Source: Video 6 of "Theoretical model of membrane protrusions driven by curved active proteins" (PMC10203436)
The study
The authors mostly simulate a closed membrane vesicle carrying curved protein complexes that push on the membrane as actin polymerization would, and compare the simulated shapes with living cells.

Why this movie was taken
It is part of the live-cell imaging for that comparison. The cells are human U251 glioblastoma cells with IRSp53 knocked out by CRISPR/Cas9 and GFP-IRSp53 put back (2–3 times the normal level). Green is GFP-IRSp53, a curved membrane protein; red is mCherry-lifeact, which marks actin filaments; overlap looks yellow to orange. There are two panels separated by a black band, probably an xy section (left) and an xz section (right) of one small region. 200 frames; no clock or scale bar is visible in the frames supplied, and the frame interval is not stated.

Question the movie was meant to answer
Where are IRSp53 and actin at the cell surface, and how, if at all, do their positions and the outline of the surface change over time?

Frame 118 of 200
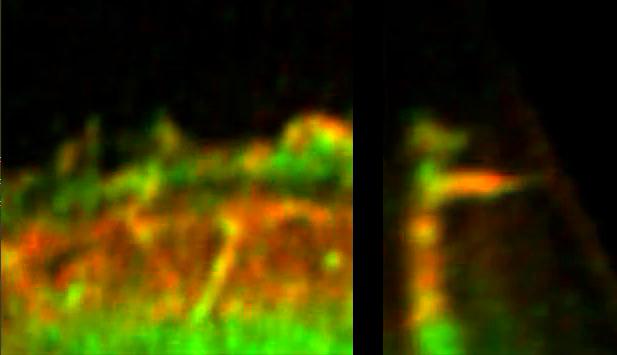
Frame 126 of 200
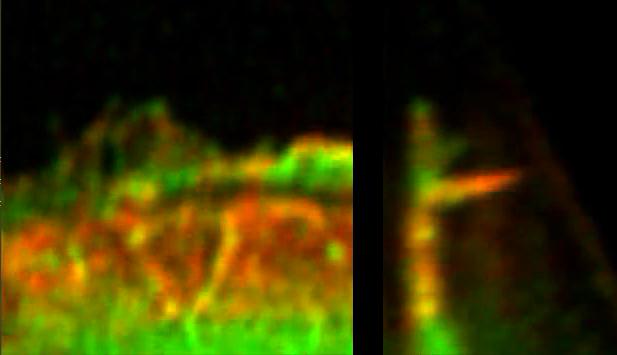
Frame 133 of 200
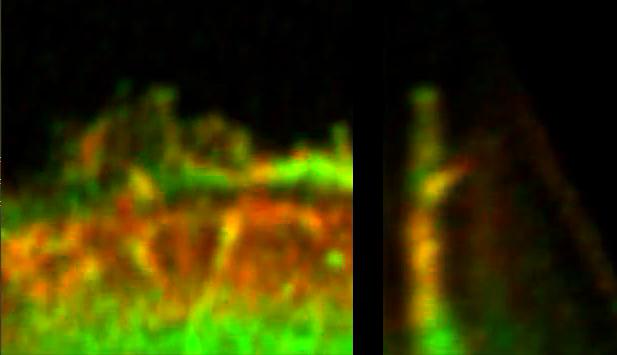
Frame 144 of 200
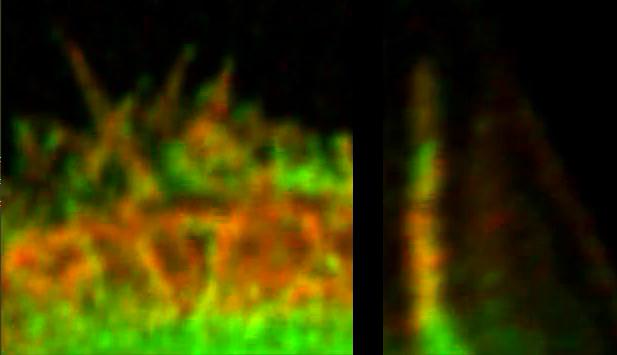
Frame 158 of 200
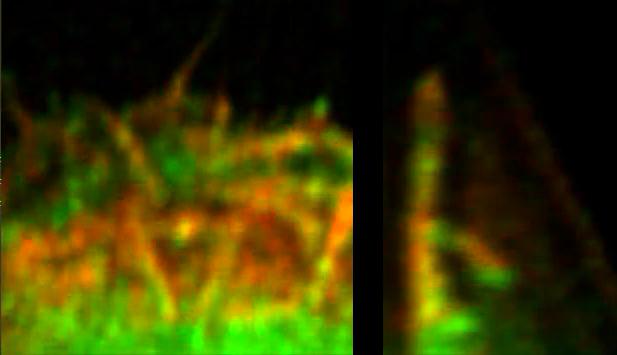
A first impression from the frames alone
The IRSp53-rich band left by a retreat may seed the next protrusion at the same place. Seen: as the far peak sinks, IRSp53 condenses into a strong band while the lifeact rim breaks up (118-133). A small IRSp53-rich spike with little lifeact then rises from this band (131-137). Several IRSp53-bearing points follow (143-144), and a lifeact-rich arch forms ahead of the band while the band dims (148-158). Similar sequences may occur at 52-63, where a lobe drops back and a thin IRSp53 outline then emerges, and at 182-192, where a lifeact arch rises from an IRSp53 patch. Established: IRSp53 binds curved membrane and links to actin regulators. Inference: retreat may leave a curvature-bound IRSp53 store that biases where the edge protrudes next, a local memory that a purely actin-first cycle would not need. The notes report the pieces but not the repeating cycle.

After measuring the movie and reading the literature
Left-behind IRSp53 band did not set protrusion order
In one cell, after a part of the edge sank back on a bright zone of the curved-membrane protein IRSp53, most of the neighbouring edge with less IRSp53 pushed out first, while the bright zone drifted inward and faded.

A cell's thin margin pushes out and falls back. The first reader proposed that IRSp53, an actin-linked protein that binds curved membrane, is left by a retreat as a local store that decides where the edge next pushes out. The tests that would settle this, a membrane marker, mutants and other cells, are not available; what follows concerns one cell.

The starting picture is real. On the far flank, edge height fell from 84 to 62 px between frames 118 and 130, peak IRSp53 rose from 183 to 218 by frame 133, and peak lifeact dropped from 194 to 134 by 139. A small spike with little lifeact follows, and later a lifeact-rich arch. I found no splice or repeated frames.

The band looks like a leftover more than a fresh gathering. Summed IRSp53 in the flank fell 16% during the retreat while its density rose 13%. The zone already lay behind the actin rim at frame 100, and the edge sank towards it. Thickness and tilt may contribute; the xz panel does not cover this flank.

Nor did the band set the order of advance. Margin at x 160-265 moved first, at 132-134; most of the IRSp53-rich stretch followed at 137-155, and richer bins moved later (rho +0.64 to +0.72). The zone meanwhile moved inward and halved in brightness while new edge grew ahead. Over five events, richer margin moved later in three, mostly earlier in one (52-63) and showed no relation in one. At 75 clustered retraction minima, edge IRSp53 did not predict later advance (rho 0.14, p 0.40), though a planted signal was found.

Some results favour the reader. The single richest bin, at the image border, advanced early with the spike. Within the flank alone the opposing correlation is weak (+0.24 to +0.41). At 52-63 richer bins mostly moved earlier, as did lifeact-richer ones. Onset also spreads sideways, so position confounds all of these comparisons.

One relation stands: the IRSp53/lifeact ratio is higher while edge advances (r 0.25-0.42, largest null 0.19), fading with lag. Late actin filling or channel timing could explain it.

Nearest published results are ArhGAP44 enriched at collapsing lamellipodia and I-BAR occasionally leading actin. The source paper describes moving, merging protrusions and marks structures here as moving to the center, without this sequence. The memory idea is unsupported here, not disproved in general.

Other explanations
1) IRSp53 band as local memory that seeds protrusion. For: edge green is high at retraction minima (z +0.72, versus -0.54 at maxima); the border spike; richer-earlier at 52-63. Against: 3 of 5 events run the opposite way; at 75 clustered minima edge green did not predict advance at 15 frames (rho 0.14, p 0.40; peak green -0.05, p 0.81), while a planted signal gave 0.76; lifeact is also high at minima (z +0.36). The decisive tests, a membrane marker and I-BAR or SH3 mutants, cannot be run here. About 0.1.
2) IRSp53 is relatively high and lifeact low in edge that is already advancing. Green/red at the edge follows velocity at lag 0 (r 0.25-0.42 in five edge definitions; time-shift null sd 0.04-0.05, largest 0.19). At 10 frames r is 0.11-0.23, inside the null's largest; after removing current velocity 0.11-0.24. Ratio at minima versus later advance: rho 0.27, p 0.08, uncorrected over five markers. Sequential channels or late actin filling could produce it. Compatible with the best explanation; 0.5 that it is biological.
3) Lateral spread decides onset. For: onset runs steadily from x 160-265 towards x 325. This would make any link of green with onset, in either direction, a matter of position. Compatible with the best explanation.
4) Geometry: a ruffle entering or leaving the slab. For: ruffles stand up at similar y in the xz panel at 77-131. That panel follows columns near x=146, not the flank, so it cannot be excluded there. About 0.15 as main cause.
5) Bleaching, splice or saturation as main cause: not supported.

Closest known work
Nearest opened: PMC4381785 (passages). The curvature sensor ArhGAP44 (N-BAR) is enriched over a cytosolic reference at collapsing lamellipodia. Same: a BAR protein high at retraction. Different: it senses inward deformation and limits filopodium initiation; a reference channel was used.
PMC2682576 (opened, passages): expressed IRSp53 I-BAR transiently leads actin in rare protruding filopodia; I-BAR segments that lost actin may be refilled. Different: isolated domain, filopodia, no site memory.
PMC8185649 (opened, passages): WAVE recruits IRSp53 to lamellipodia and saddle curvature; WAVE enrichment correlates with membrane velocity. Different: no retraction band.
Openings only: PMC6385187, PMC4634128, PMC8942371, PMC5730206. A remembered Nature Physics paper on curvature feedback in search patterns was not found and is only a lead.
Left as new: only the description, in one cell, of a full-length IRSp53-rich zone that persists and moves inward while new edge forms ahead.

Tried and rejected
Checked duplicates, splices, bleaching, saturation (1, 21); columns followed by the xz panel (8); kymographs and band tracking (15, 35); onset order in the named event (21); 75 minima with shifted nulls and a planted control (22); lead-lag in five edge definitions (27); onset order in five events at three thresholds and two advance sizes (38). Rejected for this movie: net gain of IRSp53 in the flank during the retreat, and edge IRSp53 as a general predictor (weak effects could be missed). Green alone against velocity was -0.14 to 0.07 at lag 0, 0.06-0.17 at 5 and 0.12-0.19 at 10 frames, mostly within the null's largest. Not run: membrane normalisation, thickness correction, mutants, other cells, 3D tracking of the far flank, measurement of movie 5. Frame interval not established.

